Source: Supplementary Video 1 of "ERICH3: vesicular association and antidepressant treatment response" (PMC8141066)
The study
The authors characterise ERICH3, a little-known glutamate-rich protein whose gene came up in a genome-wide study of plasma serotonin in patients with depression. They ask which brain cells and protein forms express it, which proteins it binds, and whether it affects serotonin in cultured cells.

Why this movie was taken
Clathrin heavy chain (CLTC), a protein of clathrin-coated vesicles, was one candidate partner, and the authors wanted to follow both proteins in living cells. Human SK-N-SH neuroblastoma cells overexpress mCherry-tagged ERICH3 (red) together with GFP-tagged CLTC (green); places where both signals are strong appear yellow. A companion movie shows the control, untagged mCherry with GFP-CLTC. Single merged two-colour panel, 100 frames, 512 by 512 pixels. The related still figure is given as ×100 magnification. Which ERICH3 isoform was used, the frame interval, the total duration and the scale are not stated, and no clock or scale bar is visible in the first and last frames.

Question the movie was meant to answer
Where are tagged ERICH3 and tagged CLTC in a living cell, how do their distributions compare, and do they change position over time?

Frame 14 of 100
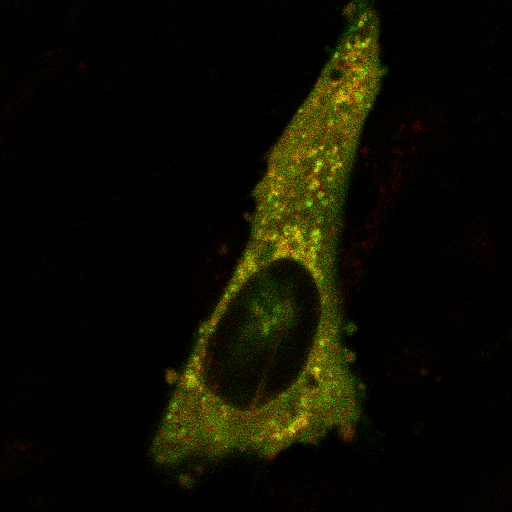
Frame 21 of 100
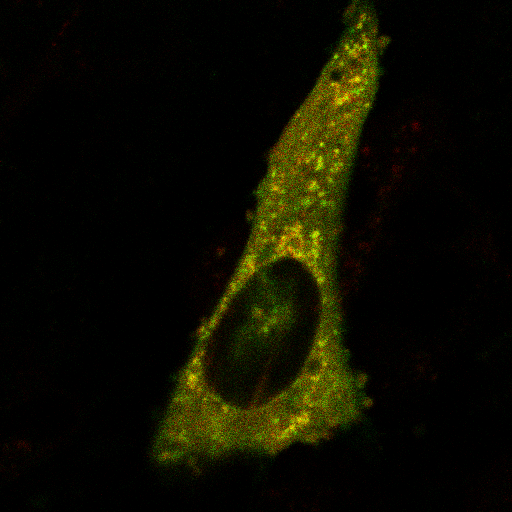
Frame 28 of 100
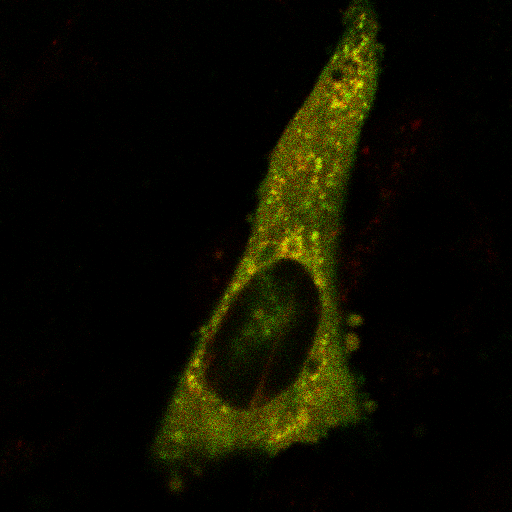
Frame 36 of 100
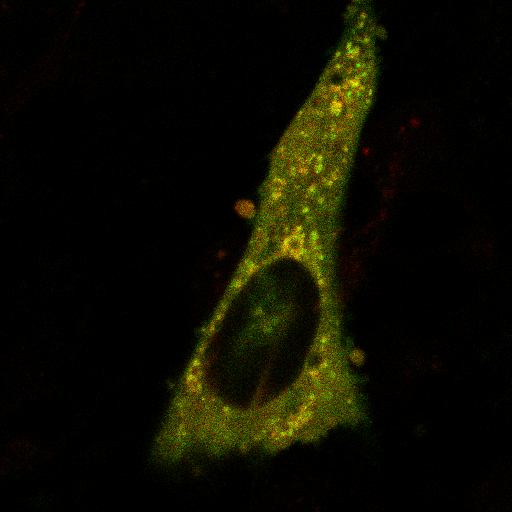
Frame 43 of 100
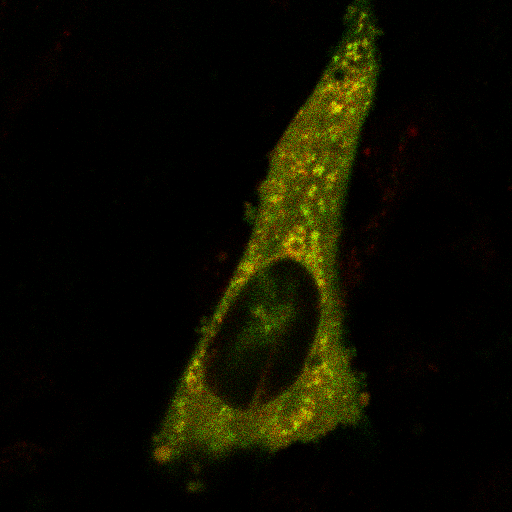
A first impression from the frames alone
Blebs separate the two proteins: young blebs are ERICH3-weighted and become CLTC-weighted as they shrink. Seen: newly inflated blebs are smooth, free of bright puncta and often richer in mCherry-ERICH3 than the cell body. As they shrink, they turn into small CLTC-weighted tags. The process-flank site goes through this twice, and young and old blebs of opposite balance sit side by side, so whole-cell bleaching is a poor explanation. Known from other work: bleb inflation draws cytosol through or past a disrupted cortex, and clathrin triskelia are large and partly bound in coats. Inference: the blebs act as a natural fractionation assay. They suggest a soluble ERICH3 pool that is not tied to CLTC, even though the two share most puncta, and some CLTC that stays at membrane or cortex. This qualifies the candidate-partner idea, because only a fraction of ERICH3 may be with clathrin structures.

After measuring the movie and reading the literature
Fresh cell blebs favour ERICH3, shrinking ones clathrin
In one neuroblastoma cell, 27 of 29 tracked surface bubbles shifted from relatively ERICH3-rich when new to relatively clathrin-rich as they shrank, because the tagged ERICH3 signal fell more than the tagged clathrin signal.

The decisive tests cannot be run: no free soluble reporter, membrane marker, swapped tags or z-stack exists, and the cell with untagged mCherry does not bleb. A search for a clathrin rim in blebs, which anchoring would predict, found none resolved. The cause is therefore inferred.

The observation itself holds. This cell blebs continually. A typical bleb inflates within one to three frames, smooth and without bright puncta, often orange; over five to ten frames it shrinks to a small, greener tag. In 27 of 29 tracked blebs, and in all 13 sites where they arise, the red-to-green ratio fell, from a median 1.13 to 0.72. Two blebs on the right side rose. In frames 46-48 a young bleb near 1.6 sits beside an old tag near 0.5.

Both proteins decline, but ERICH3 more: to a median 0.54 of its early level, against 0.83 for clathrin, which falls in 24 of 29 blebs. At maximum size, blebs hold a median 0.97 times the nearby haze of ERICH3 and 0.77 times that of clathrin, with ERICH3 ahead in 26 of 29. By the last frame the order is reversed in all but five. Real ERICH3 enrichment is not general: 16 of 29 blebs are below haze at maximum size.

Bleaching, lateral misalignment and saturation do not explain this. Growing blebs are redder than shrinking ones of equal area in 8 of 9 usable pairs, with one tie, and static thin margins are less green than half of the final tags. An axial colour offset cannot be excluded, though it would have to act alike at all sites.

The simplest reading is that a mobile red pool enters blebs more readily than clathrin and is lost more completely. Cleaved mCherry or any soluble protein might behave likewise. Nothing here measures binding or what fraction of ERICH3 is with clathrin.

The paper does not discuss blebs in the passages read, though Fig. 3c shows the orange flank bleb. It already calls ERICH3 cytosolic and vesicle-associated, with a gradient peak apart from clathrin's. Images of Figs S5 and S7 could not be opened. Expanding and retracting blebs are known to differ in protein content: Mena and VASP, then CaMKII, accumulate in expanding ones, shown against RFP. What is left as new is this protein pair, in one cell. Imaging ERICH3, clathrin and a free third colour in one blebbing cell, with tags swapped, would settle it.

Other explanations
1. Same mechanism but generic to mCherry (cleaved tag or any soluble protein): about 40%, as a version of the best explanation, not an alternative total. For: lower bands in the tagged-isoform blot. Against: nothing tested; the empty-mCherry cell does not bleb.
2. ERICH3 actively retained in expanding blebs, as Mena and CaMKII are: about 10%. For: R is at least 1.4 times haze in 7 of 29 blebs at maximum area. Against: R is below haze in 16 of 29, and G reaches haze in 8 of 29, so organelle-free volume may explain high values.
3. Axial colour offset or focus as the whole cause: about 10%. Against: all 13 sites around the cell shift the same way. For: half-radii of the channels differ in two of five profiles, in opposite directions (10.2 vs 8.7; 5.5 vs 6.4 px). Cannot be excluded without z.
4. GFP dimmed by pH or ions in young blebs: about 5-10%. Against: green does not recover as the bleb ages; it falls in 24 of 29. Not tested directly; a study of GFP-CaMKII ruled it out for that protein.
5. Pre-existing out-of-focus green surface exposed as red retreats: likely contributes to tags; pre-bleb cell area was masked at named sites, but fainter haze was not removed.
6. Bleaching, lateral misregistration, saturation, dimness-dependent colour: rejected as the main cause.

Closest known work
Nearest: PMC7817837 (opened). In DLD1 cells Mena, VASP and PIP5K gamma accumulate only in the cytoplasm of expanding blebs, with RFP as cytoplasmic control; cytoplasm is more fluid there than in retracting blebs. Same: protein composition differs by bleb phase. Differs: other proteins, and it has the control missing here.
PMC13083957 (opened): CaMKII-gamma peaks in expansion and decreases in retraction, with RFP co-expressed. Same time course as the red signal; other proteins.
PMC8141066 (source, opened): cytosolic ERICH3 pool and separate gradient peaks.
PMC6848114 (opened): ERICH3 in primary cilia; no bleb passage returned.
PMC6391022 (search abstract only): cytoplasm flows into inflating blebs. PMC13213987 (search abstract only): membrane proteins redistribute at the bleb base.
Left as new: only that the ERICH3/CLTC signal ratio changes through the bleb cycle, in one cell. Searches for clathrin in blebs returned no match.

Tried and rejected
Rejected artefacts: whole-cell bleaching, lateral shift, saturation, crosstalk-like noise, dimness-dependent colour.
My own earlier claims corrected: 'green stays nearly flat' fails as a general statement, since G falls in 24 of 29; it holds only for parts of some blebs, e.g. flank frames 36-40. '22 of 23' was selected at the red peak and is replaced by 26 of 29 at maximum area and 24 of 29 at the green peak. '10 of 10' matched pairs is 8 of 9 with a tie.
Not shown: delayed clathrin entry through the neck. The base half is often greener (tip/base R/G mostly 1.0-1.25), but cell haze spills into it. Rim enrichment of green: not resolved. In the very first frame the ratio difference is weaker (R above G in 21 of 29, p = 0.009). Control movie: no blebs, no information.

